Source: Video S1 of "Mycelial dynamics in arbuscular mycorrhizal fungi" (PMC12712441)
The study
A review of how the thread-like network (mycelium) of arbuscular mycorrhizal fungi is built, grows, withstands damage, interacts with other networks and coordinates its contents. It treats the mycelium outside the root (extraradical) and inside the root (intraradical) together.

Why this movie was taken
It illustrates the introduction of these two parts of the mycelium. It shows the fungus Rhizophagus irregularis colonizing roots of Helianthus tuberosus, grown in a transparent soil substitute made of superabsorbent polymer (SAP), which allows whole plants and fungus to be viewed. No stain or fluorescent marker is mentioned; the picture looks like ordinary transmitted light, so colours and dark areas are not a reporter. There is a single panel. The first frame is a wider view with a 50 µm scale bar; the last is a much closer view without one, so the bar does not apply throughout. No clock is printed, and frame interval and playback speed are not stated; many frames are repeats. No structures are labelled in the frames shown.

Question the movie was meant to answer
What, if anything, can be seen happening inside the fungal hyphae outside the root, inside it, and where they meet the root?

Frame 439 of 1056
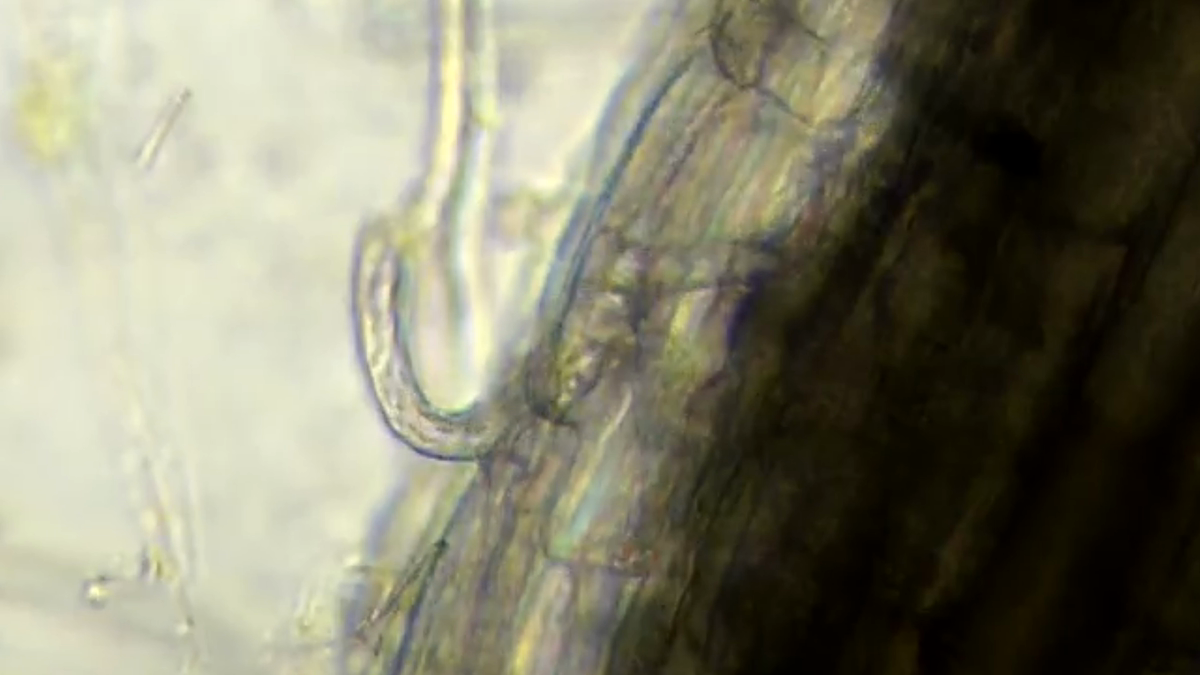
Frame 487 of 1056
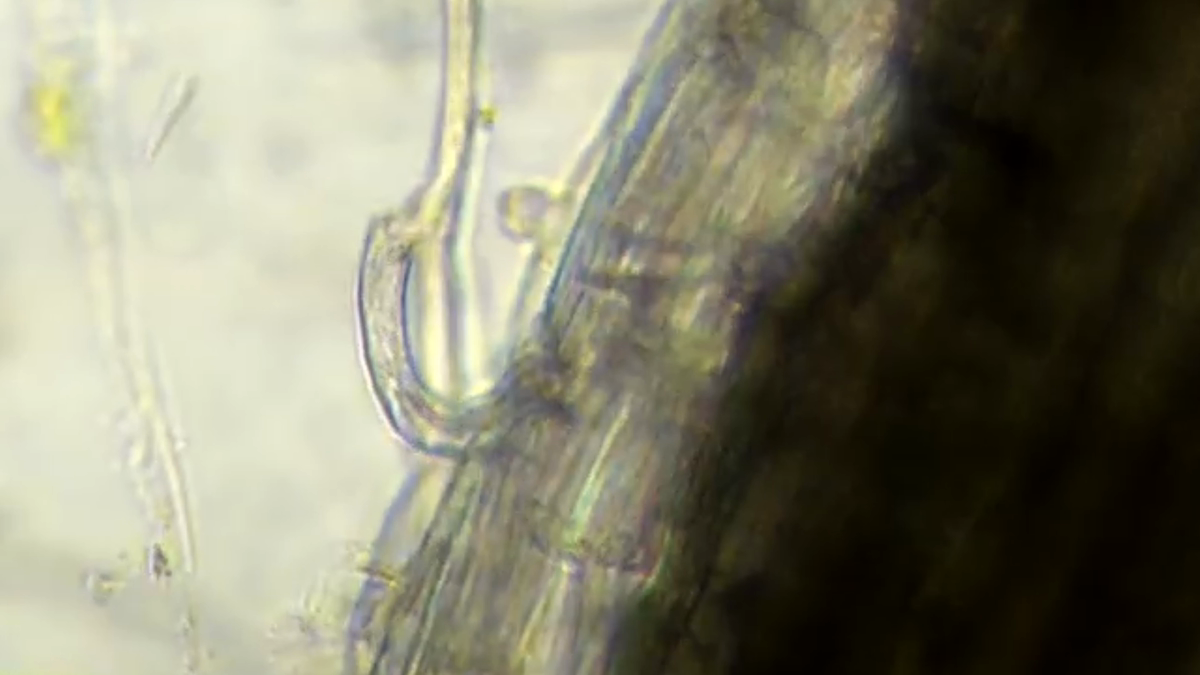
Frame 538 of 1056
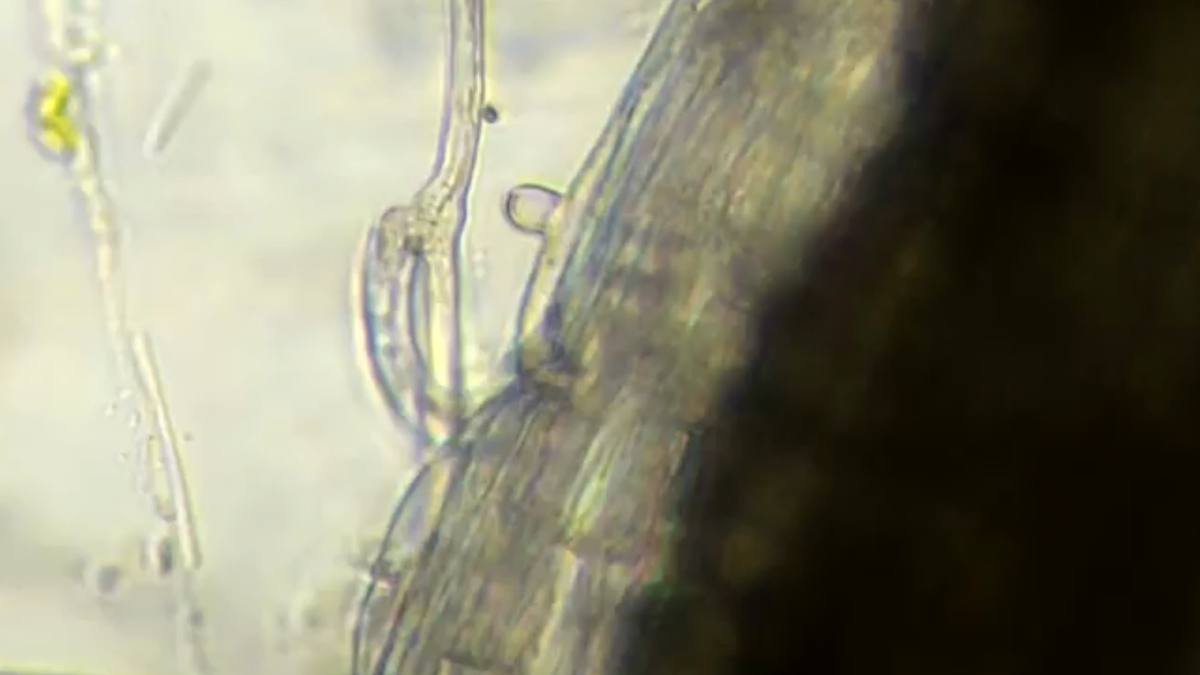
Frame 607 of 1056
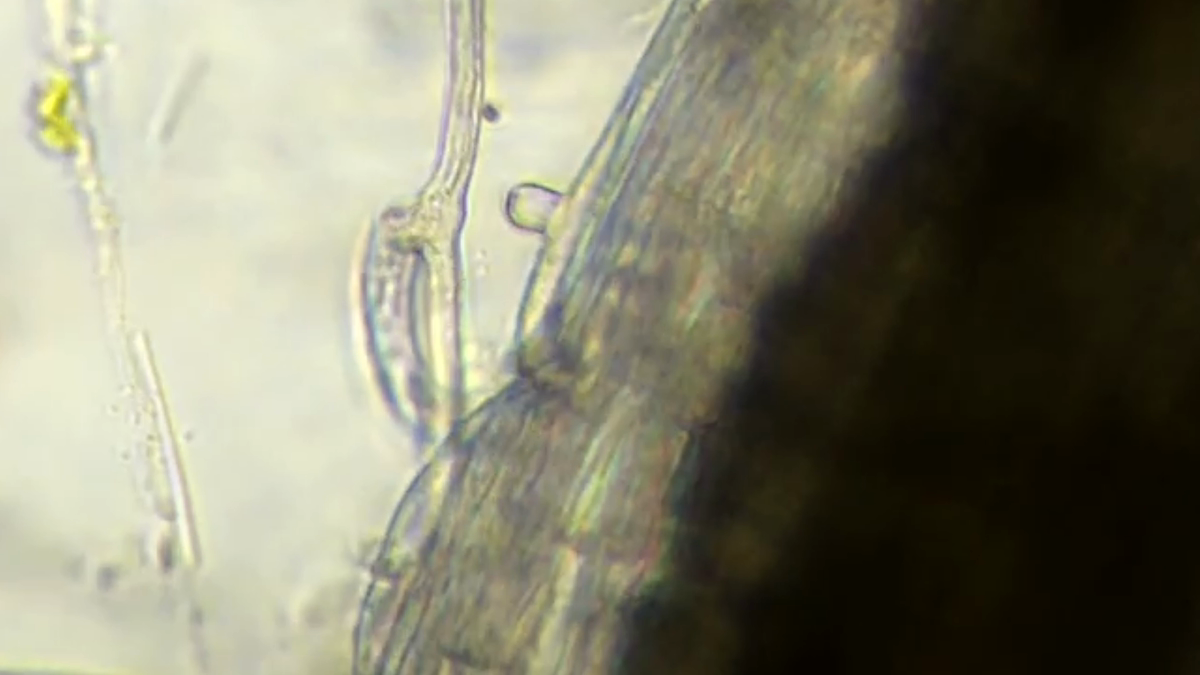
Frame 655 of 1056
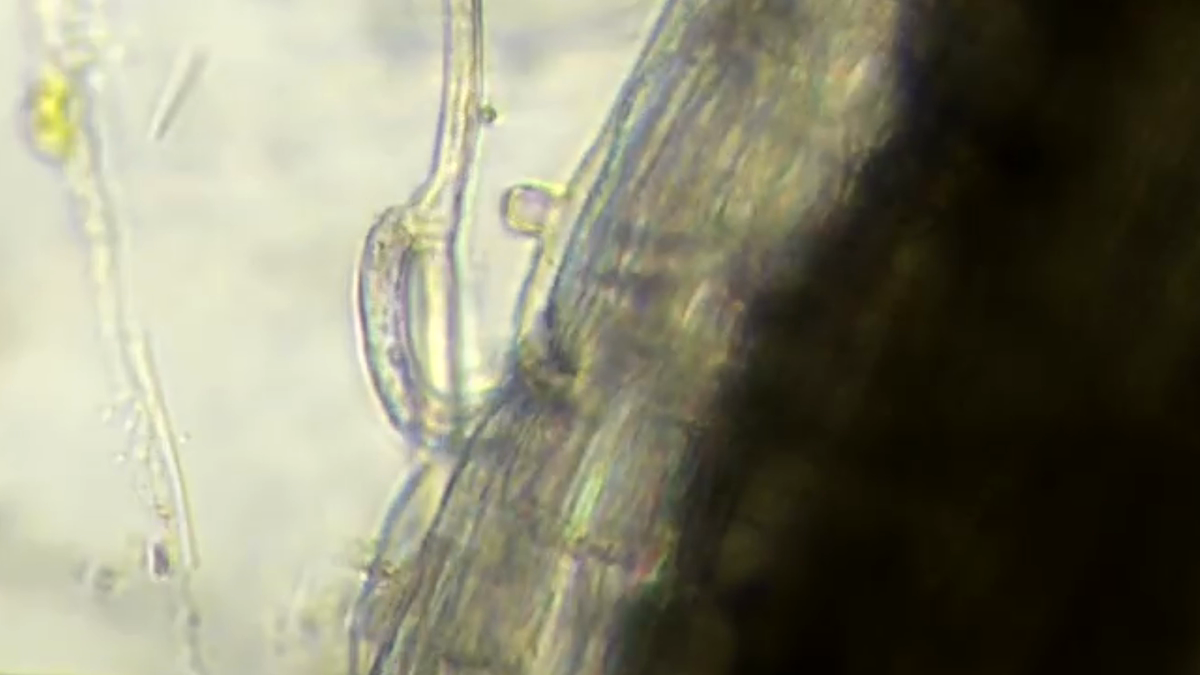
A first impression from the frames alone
The outward stream divides, and part of it turns back toward the root. Seen: granules leave the side arm, most go up the upright tube away from the root, and others turn sharply inside the shoulder and go down the pale lower arm toward the root. Side arm and lower arm enclose a narrow eye and converge in projection near the root edge. Inference: material leaving the root may be returned within a few tens of micrometres, to a second entry, to a branch passing the root, or around a small closed loop back to the same entry. That would be local root-to-root shuttling instead of simple export. The lower arm lies at a different depth, so its end is not visible.

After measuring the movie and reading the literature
Stream leaving a root splits at first junction
In one fungal thread, granules stream out of a root to a fork and from the fork flow both away from the root and down a second branch toward the root edge; the exact crossing is blurred and the far end of that branch cannot be seen, but focus suggests it does not loop back into the same exit.

Arbuscular mycorrhizal fungi are open tubes of shared cytoplasm, so material leaving a root must be routed at every fork. This movie shows one such fork (1 junction, 1 movie). A hypha leaves the root, bends like a hook and reaches a shoulder where it meets an upright tube leading away and a paler lower arm pointing back at the root edge.

What could not be shown comes first. No granule was followed cleanly from the side arm into the lower arm. Of 238 overlapping backward tracks from the lower arm, 157 led to the inner corner, none to the upright, and only 4, hugging the corner wall, to the side arm; 0 of 334 forward tracks arrived. Flow-field streamlines also stalled. The forward test is weak, as only 16 tracks reached the upright. The lower arm's far end is invisible.

What is seen is one-way motion in 3 of 3 limbs. Coherent pixels with and against the stated direction were 20,991/10 in the side arm (outward), 13,204/8 in the upright (away) and 4,451/0 in the lower arm (toward the root), with none in background lanes. Optical flow agrees. Above control level, the side arm flows outward in 24 of 30 segments and the lower arm toward the root in 6 of 8, with the same sign before and after the focus reversed. Granules at the inner corner move across, then down. With no inward flow visible in the upright, the side arm is the likely source; that is inference.

Return to the root is weaker still. The arms converge in projection but not in depth. The lower arm's right wall is sharpest near frames 575-591 at the root edge, the hook bottom near 447 and 707. The left wall is less consistent. The same right wall continues into the upright, so the simplest anatomy is a runner hypha passing the root, joined to its entry by the side arm. A loop to the same entry is unlikely; a second entry out of sight remains possible. A flux estimate from widths did not balance and is not used.

The review captions this video only as cytoplasmic continuity; its opened figures and full supplement show no such junction. The nearest opened study reports bidirectional flow in most runner videos and network loops. What remains new is one example of a divided outflow beside a root entry. Cargo, driving force and net transfer are untested; a confocal stack or photoactivated dye would decide the destination.

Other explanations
1. Second root entry just out of view (local root-to-root link): about 0.17. For: flow toward the root edge; hyphae are known to re-enter roots. Against: no entry visible and no flow detected past the edge, though that area is out of focus.
2. Closed loop to the same entry: about 0.04. For: convergence in projection. Against: best focus of the lower arm near y=383 (about 520-590) differs from the hook bottom (about 447) by roughly 70-140 file frames of sweep; it would need a steep hidden dive.
3. Lower-arm stream fed by the upright, not the side arm: about 0.05. Against: 8 inward versus 13,204 outward coherent pixels in the upright and 0 of 238 backward tracks. For: the missing unbroken side-arm track; a return lane above or below focus is not excluded.
4. Focus drift, compression or an out-of-focus edge: about 0.02. Against: controls 0 coherent pixels; opposite directions in the same frames; same sign in 5 of 5 segments clearly before or after the focus reversal.
5. Two-way streaming inside each tube: not seen in the focused planes in 3 of 3 limbs; unfocused planes untested.

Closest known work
PMC11882455 (Oyarte Galvez et al. 2025, Nature; opened in passages). Same: label-free bright-field granule flow in Rhizophagus runner hyphae by kymograph, networks with fusion loops, flow toward and away from roots. Differs: root-organ culture, fungus-only compartment, flow bidirectional in most of >1,600 videos. Left as new: one example of a divided, one-way outflow at the fork next to a root entry in a whole plant; not described in the passages read.
PMC12712441 (source, opened): same movie; states continuity and general bidirectional streaming, not the split.
PMC6775453 (abstract only): nuclear rerouting in branched Phytophthora hyphae; related idea, different organism and cargo.
Searches on SAP culture, root re-entry, entry points, streaming and hyphopodia gave nothing closer in titles and abstracts.

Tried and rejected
Optical-flow streamlines: 96 of 96 stalled at the shoulder. Patch tracking: 0 of 334 forward tracks reached the lower arm; low power, since only 16 reached the upright where flow is plain, and backward tracks from the upright reached only the shoulder (115 of 319), never the side arm. Width-based flux balance: equal speeds and round tubes give outflow about 1.35 times inflow, which does not close; soft walls may explain it but it is not support. Kymograph past the root edge: no credible motion, uninformative because out of focus. Arrows near y=500 in a check, and arrows right of the lower arm, reverse between focus sweeps and were read as defocus shift. No other movie available.

